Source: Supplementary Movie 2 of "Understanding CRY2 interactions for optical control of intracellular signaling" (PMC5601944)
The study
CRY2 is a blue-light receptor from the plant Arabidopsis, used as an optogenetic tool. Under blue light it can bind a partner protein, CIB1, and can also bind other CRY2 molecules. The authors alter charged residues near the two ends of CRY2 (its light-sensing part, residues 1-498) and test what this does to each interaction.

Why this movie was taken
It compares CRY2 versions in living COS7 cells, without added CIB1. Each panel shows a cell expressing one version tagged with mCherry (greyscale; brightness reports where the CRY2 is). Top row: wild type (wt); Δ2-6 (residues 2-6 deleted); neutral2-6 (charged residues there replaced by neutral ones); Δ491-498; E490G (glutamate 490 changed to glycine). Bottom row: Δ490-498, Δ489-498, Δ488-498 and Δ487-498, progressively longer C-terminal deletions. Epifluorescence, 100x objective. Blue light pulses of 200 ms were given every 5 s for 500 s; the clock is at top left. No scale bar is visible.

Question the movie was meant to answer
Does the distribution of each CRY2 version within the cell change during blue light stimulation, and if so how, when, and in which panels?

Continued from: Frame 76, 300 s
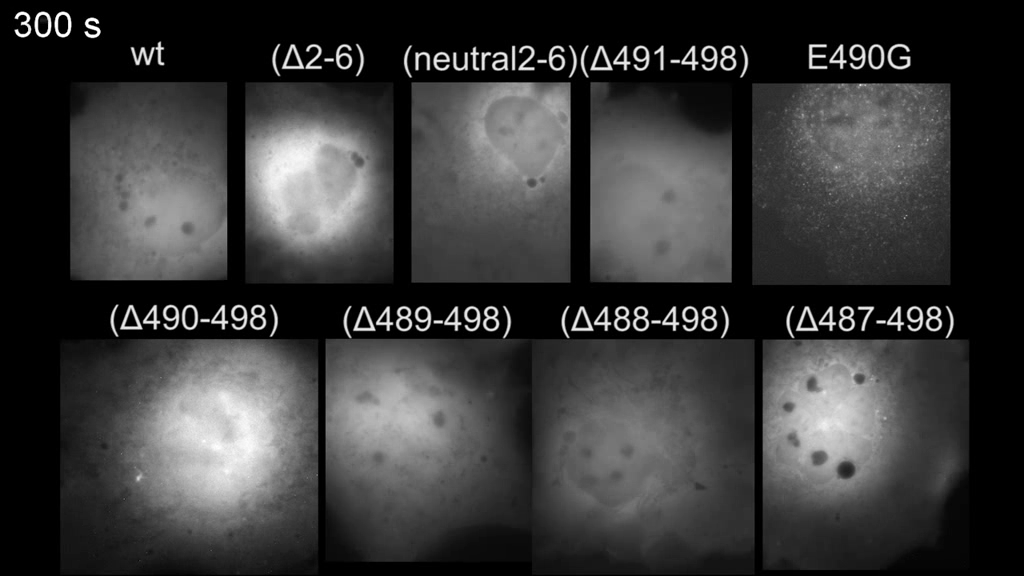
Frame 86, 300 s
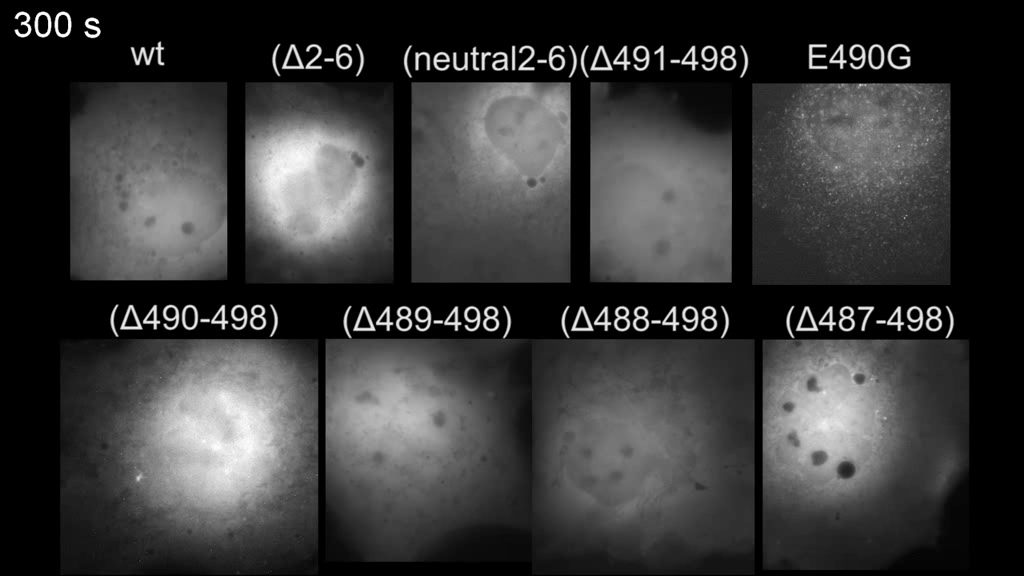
None of the CRY2 versions has redistributed further: the clock still reads 300 s, so the cells have had no more light or time for clusters to grow. The brighter E490G puncta keep their places, as do the specks beside the Δ487-498 nucleus, while the fine grain between them only flickers with compression. CRY2 in neutral2-6 stays smooth around its dimmer nucleus and excluded vesicles.

The state reached after sixty pulses does allow one comparison. E490G and Δ490-498 both lack glutamate 490, yet so far only E490G has filled its cytoplasm with puncta, and it has done so in the dimmer cell. Losing that negative charge therefore does not by itself give equally fast visible clustering, and the rest of the tail may set how quickly molecules assemble. This is tentative, because Δ490-498 could simply be slower, each version is represented by one cell, and strong diffuse mCherry in the thick Δ490-498 cell could hide small oligomers.

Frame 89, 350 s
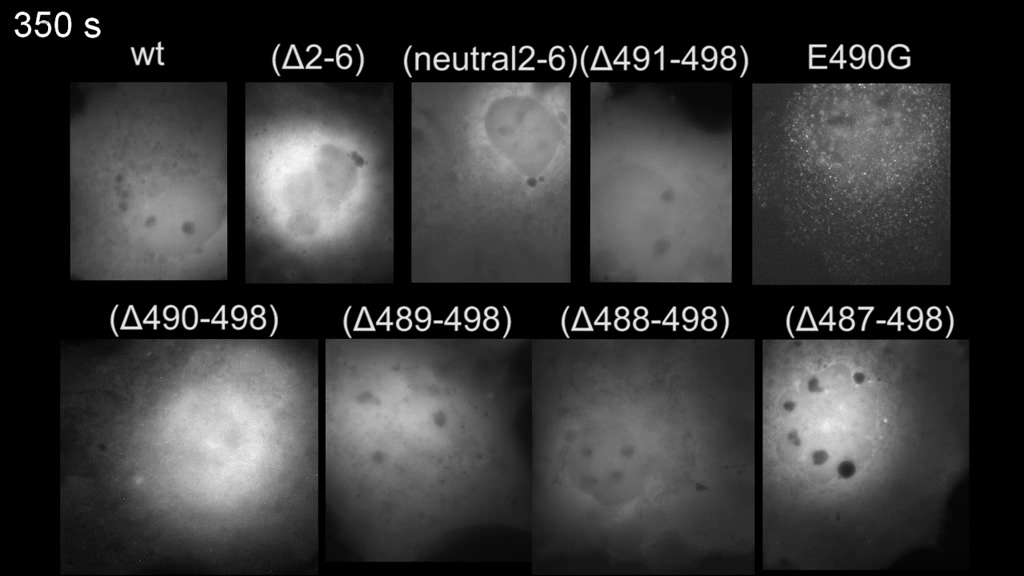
E490G CRY2 is still gathering into clusters: after about seventy pulses its puncta are brighter around the nucleus, and more of them stand out in the outer cytoplasm. The free pool therefore probably still supplies activated molecules, although some of the gain could come from small clusters merging. The puncta remain scattered rather than collapsing into a few large bodies, perhaps because clusters diffuse slowly through crowded cytoplasm and meet rarely.

The Δ490-498 cell has shifted in focus: its lone peripheral spot has spread into a dim haze while the nuclear and cytoplasmic texture around it changed too, so that spot has not dissolved. At the same time a few faint bright specks are scattered in its thin peripheral cytoplasm that were not evident at 300 s. They may be the first small CRY2 assemblies, or structures brought into view by the new focal plane.

In Δ487-498, one speck beside the nucleus stays bright while its neighbours have faded, which weakens the case for steadily growing clusters, and the band at its margin has gone. The Δ488-498 streaks keep the same contrast against the dimming cell, favouring folds or cytoplasmic texture over CRY2 assembly. CRY2 in the other versions remains dispersed.

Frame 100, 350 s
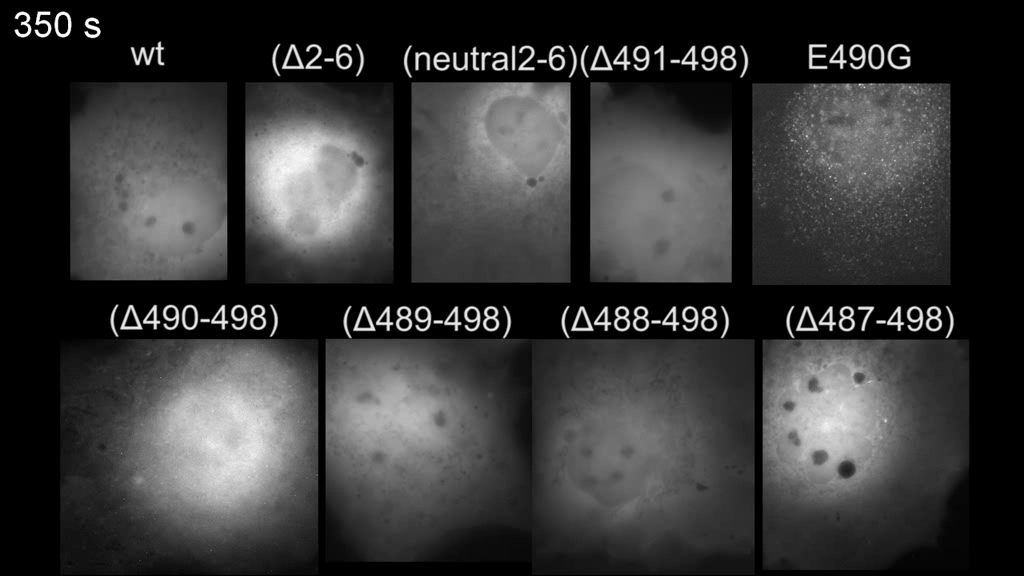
None of the CRY2 versions has redistributed further: the clock still reads 350 s, so the cells have had no more light or time for assembly. The E490G puncta keep their places from the nucleus out to the periphery, and the slightly sharper texture in Δ490-498 and Δ488-498 is compression noise, so it cannot settle whether the faint peripheral specks in Δ490-498 are new oligomers.

The E490G puncta also overlie the nucleus, but epifluorescence cannot tell clusters inside it from those in cytoplasm above or below. The wt cell has lost about a third of its displayed signal since 0 s, nucleus and cytoplasm together, which looks like photobleaching rather than redistribution. Its smooth mCherry after about seventy pulses fits other work in HeLa cells, where mCherry-tagged wild-type CRY2 (1-498) formed few clusters (PMC5482817). One cell therefore shows no visible clustering here, not an inability to self-associate: in other work light drives wild-type CRY2 into tetramers, more completely at higher concentration (PMC12661439), and tetramers would be too small to see here.

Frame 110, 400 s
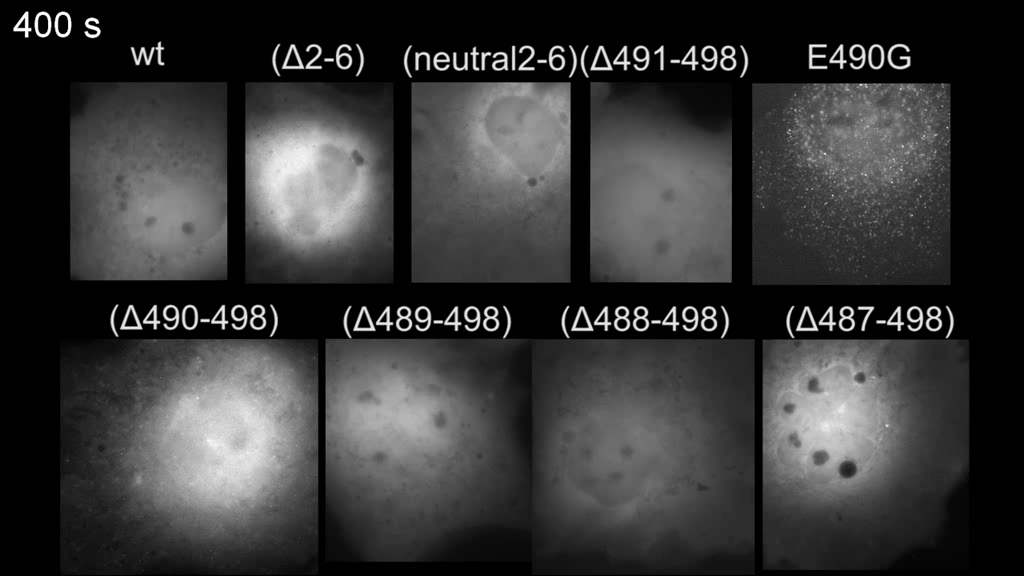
E490G CRY2 continues to condense into clusters: after about eighty pulses the puncta are brighter and stand out more individually from the signal between them, around the nucleus and in the outer cytoplasm. Clusters are therefore probably still capturing activated CRY2 or merging with neighbours. The diffuse pool is now visibly paying for this: near the nucleus the signal between puncta is some 10-20% lower than at 50 s, although the total there has hardly changed.

Δ490-498 CRY2 is probably beginning to cluster. Cytoplasmic texture and the nuclear outline have come back into view, and with them small bright points scattered through the peripheral cytoplasm as well as near the nucleus, more than at 350 s and over twice as many as at 300 s, when the cytoplasm was also textured. Refocusing may exaggerate the gain, and the mark beside the nucleolus was already present at 350 s, but the spread of new points is hard to explain by focus alone. The bright speck beside the Δ487-498 nucleus is about as bright as before and still isolated, which again argues against widespread recruitment. CRY2 stays dispersed in the other versions.

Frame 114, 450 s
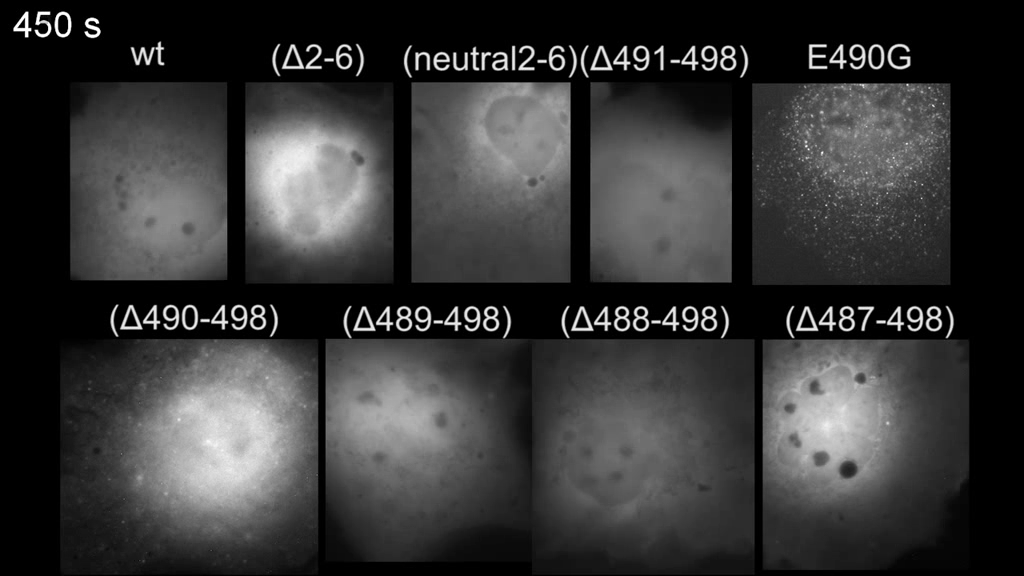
Δ490-498 CRY2 now shows convincing signs of self-association: after about ninety pulses, many small round puncta dot the cytoplasm around the nucleus and toward the periphery, nearly three times as many bright points as at 300 s and brighter than at 400 s. The mark beside the nucleolus has softened, so the focal plane has shifted slightly. Some puncta may therefore have formed earlier out of view, but their rising number and wide spread are hard to explain by vesicles alone. Most of this CRY2 is still diffuse. Losing glutamate 490 along with the rest of the tail therefore does permit visible clustering, later than in E490G; it may be slower, weaker or masked by the bright diffuse pool.

E490G puncta are brighter and more separate, but hardly more numerous than at 400 s, consistent with continued capture or merging rather than new nucleation. The lone speck beside the Δ487-498 nucleus remains without multiplying. The other versions, including Δ491-498, which keeps glutamate 490, and the longer deletions Δ489-498 and Δ488-498, stay dispersed.

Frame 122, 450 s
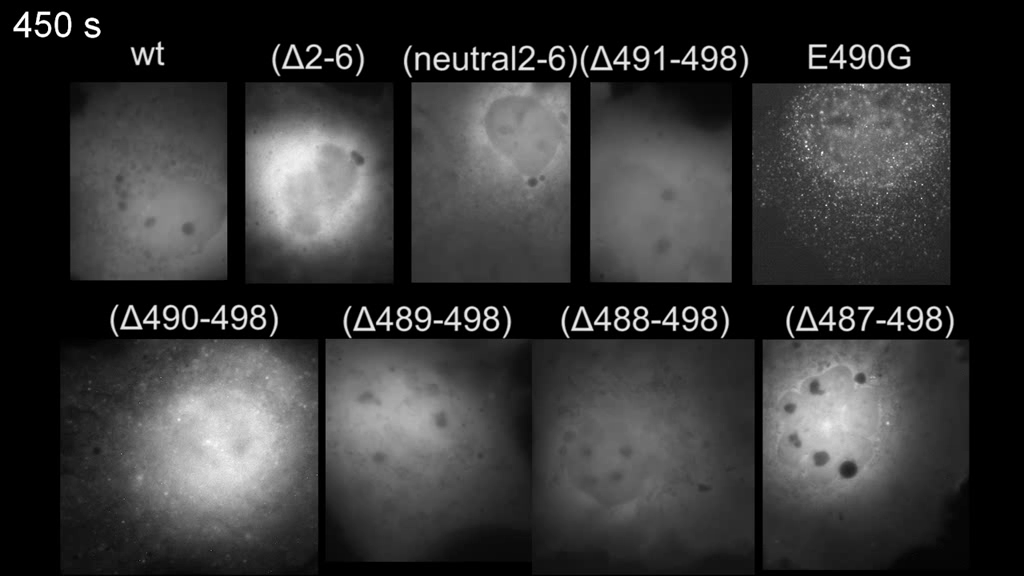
None of the CRY2 versions has redistributed further: the clock still reads 450 s, so the cells have had no more light or time for clusters to grow. The brighter puncta in E490G and Δ490-498 keep their places. That makes them more likely to be real structures, unlike the flickering compression grain, but says nothing about their stability.

The state after about ninety pulses suggests that clustering does not simply increase as the tail is shortened. Δ490-498 shows puncta, yet CRY2 remains mostly smooth both in Δ491-498, which keeps glutamate 490, and in Δ489-498, which also loses residue 489. One guess is that removing the negative glutamate favours self-association, while residue 489 helps when it is left near the exposed end. With one cell per version and unequal expression and focus, this is only suggestive.

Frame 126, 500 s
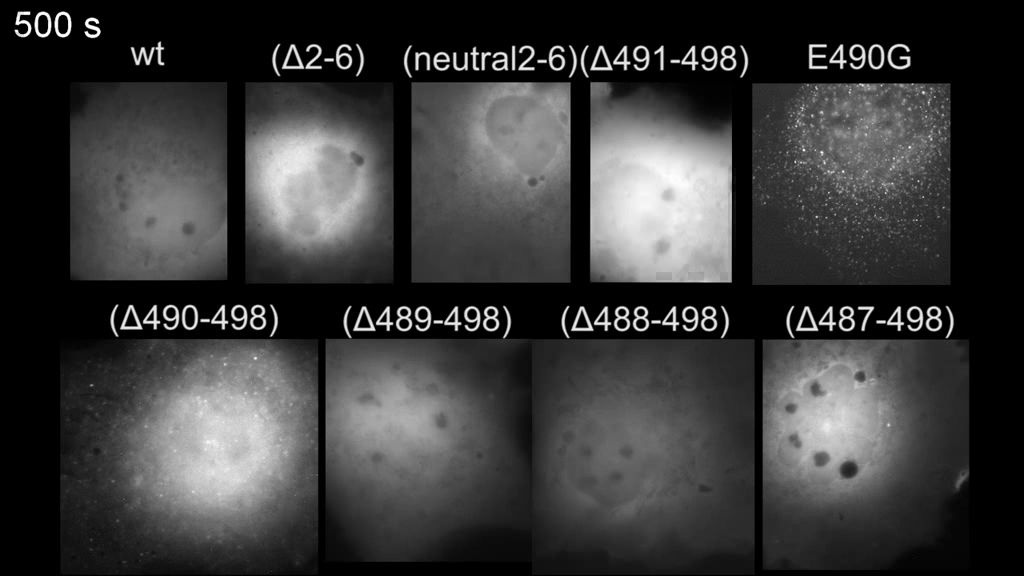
Δ490-498 CRY2 has continued to self-associate: by the end of the 500 s pulse series, its puncta are more numerous, brighter and more distinct in the peripheral cytoplasm, with a few especially strong ones, while most protein is still diffuse. This supports real, late assembly over a passing focus effect. The lone spot seen since 50 s is still only a haze, so it was not the seed of this response. E490G puncta remain scattered and no more numerous than at 450 s, yet they have brightened again by about as much as in earlier steps, so growth by capture or merging has not visibly slowed even though new sites have stopped appearing.

The whole Δ491-498 cell has brightened abruptly, nucleus and cytoplasm together in the same proportion, with its nucleoli in place. Synthesis could not double CRY2 in 50 s, so this is almost certainly a display rescaling; even at this contrast no convincing puncta appear.

A bright curved structure has appeared at the Δ487-498 cell margin, probably a membrane ruffle with thicker cytoplasm, while the speck beside the nucleus stays isolated. CRY2 in the other versions is still dispersed, so only E490G and, later, Δ490-498 cluster convincingly here.

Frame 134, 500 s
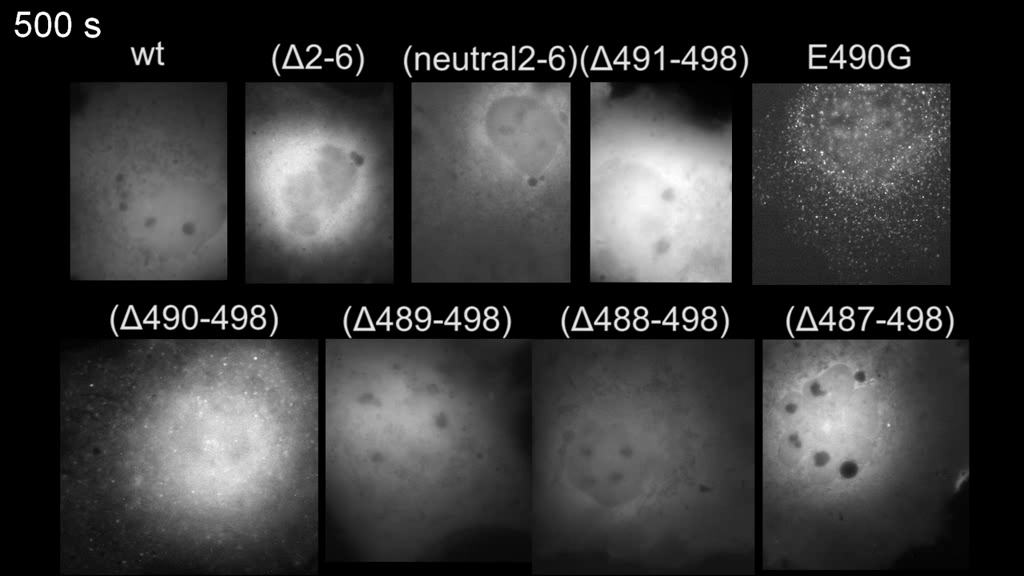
None of the CRY2 versions has redistributed further: the clock still reads 500 s, so the cells have had no more light or time for assembly. The E490G and Δ490-498 puncta keep their places, while CRY2 elsewhere stays mostly dispersed around the same nucleoli and excluded organelles. The rescaled Δ491-498 cell is bright but scarcely saturated, and its texture is easier to see than before, so the absence of puncta there is fairly well supported; small oligomers would still be invisible.

The end state says little about the N-terminal charges. Δ2-6 and neutral2-6 form no visible clusters, but neither does wt, so a loss of self-association could not be detected here. Any effect of those residues on CIB1 binding is untested, as no CIB1 was added. Because the movie includes no dark recovery, it also cannot show whether the E490G and Δ490-498 clusters dissolve once activated CRY2 reverts.

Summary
CRY2 binds FAD. From other work, blue light changes the flavin's redox state and lets activated CRY2 bind other CRY2 molecules. With no CIB1 added, bright mCherry puncta mainly report self-association. At 0 s every version was largely diffuse around nucleoli and excluded organelles, apart from a small dot and fold-like structures in Δ487-498.

E490G responded most strongly: a few specks brightened beside its nucleus at 100 s, small points had roughly doubled by 150 s, fine puncta were visible at 200 s and clearly resolved at 250 s. Their number levelled off by about 400 s, but they kept brightening to 500 s without widening. Meanwhile the diffuse signal between perinuclear puncta fell by roughly 20-30% as the total there stayed nearly constant. Nucleation thus seems to end before growth, which then draws on the diffuse pool or on merging. Δ490-498 followed later: faint specks at 350 s, more at 400 s, convincing puncta at 450 s and brighter ones at 500 s, with most protein still diffuse. Its lone peripheral spot, present from 50 s, never grew and is probably unrelated. CRY2 in the other versions stayed dispersed. Specks in Δ487-498 were there from the start and did not multiply.

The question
Yes, distribution changes, but convincingly in only two panels. E490G goes from diffuse (0 s) to fine puncta (200 s) and strong ones (250-500 s). Δ490-498 clusters later: possibly at 350 s, probably at 400 s, clearly at 450 and 500 s. Wt, Δ2-6, neutral2-6, Δ491-498, Δ489-498, Δ488-498 and Δ487-498 show no rise in puncta attributable to clustering.

The movie answers clearly for E490G, and a second E490G cell in the study's Supplementary Movie 3 follows a similar course. It answers reasonably for Δ490-498, where focus shifts blur the onset. Otherwise each version is one cell, expression and focus differ, and small oligomers would be invisible. Some cells, such as wt, also lost up to 40% of their signal evenly, probably by bleaching, and Δ491-498 was rescaled at 500 s. Without an unilluminated control or dark recovery, light dependence is inferred from timing. Because wt does not cluster, as for mCherry-tagged CRY2 elsewhere (PMC5482817), any loss of self-association in the N-terminal variants cannot be seen.

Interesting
The nucleus is dimmer than the surrounding cytoplasm in Δ2-6 and, by only about 10-20%, in neutral2-6, but not in wt. The N-terminal charges might aid nuclear entry or retention. Confidence is low, with one cell each and thickness effects; confocal nuclear-to-cytoplasmic ratios in many cells, plus nuclear photobleaching recovery, would test it.

Clustering appears when residues 490-498 are removed, but not visibly when arginine 489 goes too. A positive charge at the exposed end might promote contacts once glutamate 490 is gone. Supplementary Movie 3 supports a charge effect: R489D and R489E stay diffuse, while E490R and E490H cluster sooner than E490G. Yet R489E,E490R also clusters, so a positive charge at 489 itself is not essential. Confidence is moderate; neutral and positive substitutions at 489 within Δ490-498, in cells matched for expression, would test it.

E490G puncta overlying the nucleus look broader than peripheral ones throughout the response. Some may lie inside it: in HeLa cells, E490G clusters gather at nuclear speckles (PMC5482817). Confidence is low, because epifluorescence superimposes cytoplasm above and below and defocus enlarges spots. Confocal stacks with a speckle marker, and versions confined to nucleus or cytoplasm, would distinguish these.

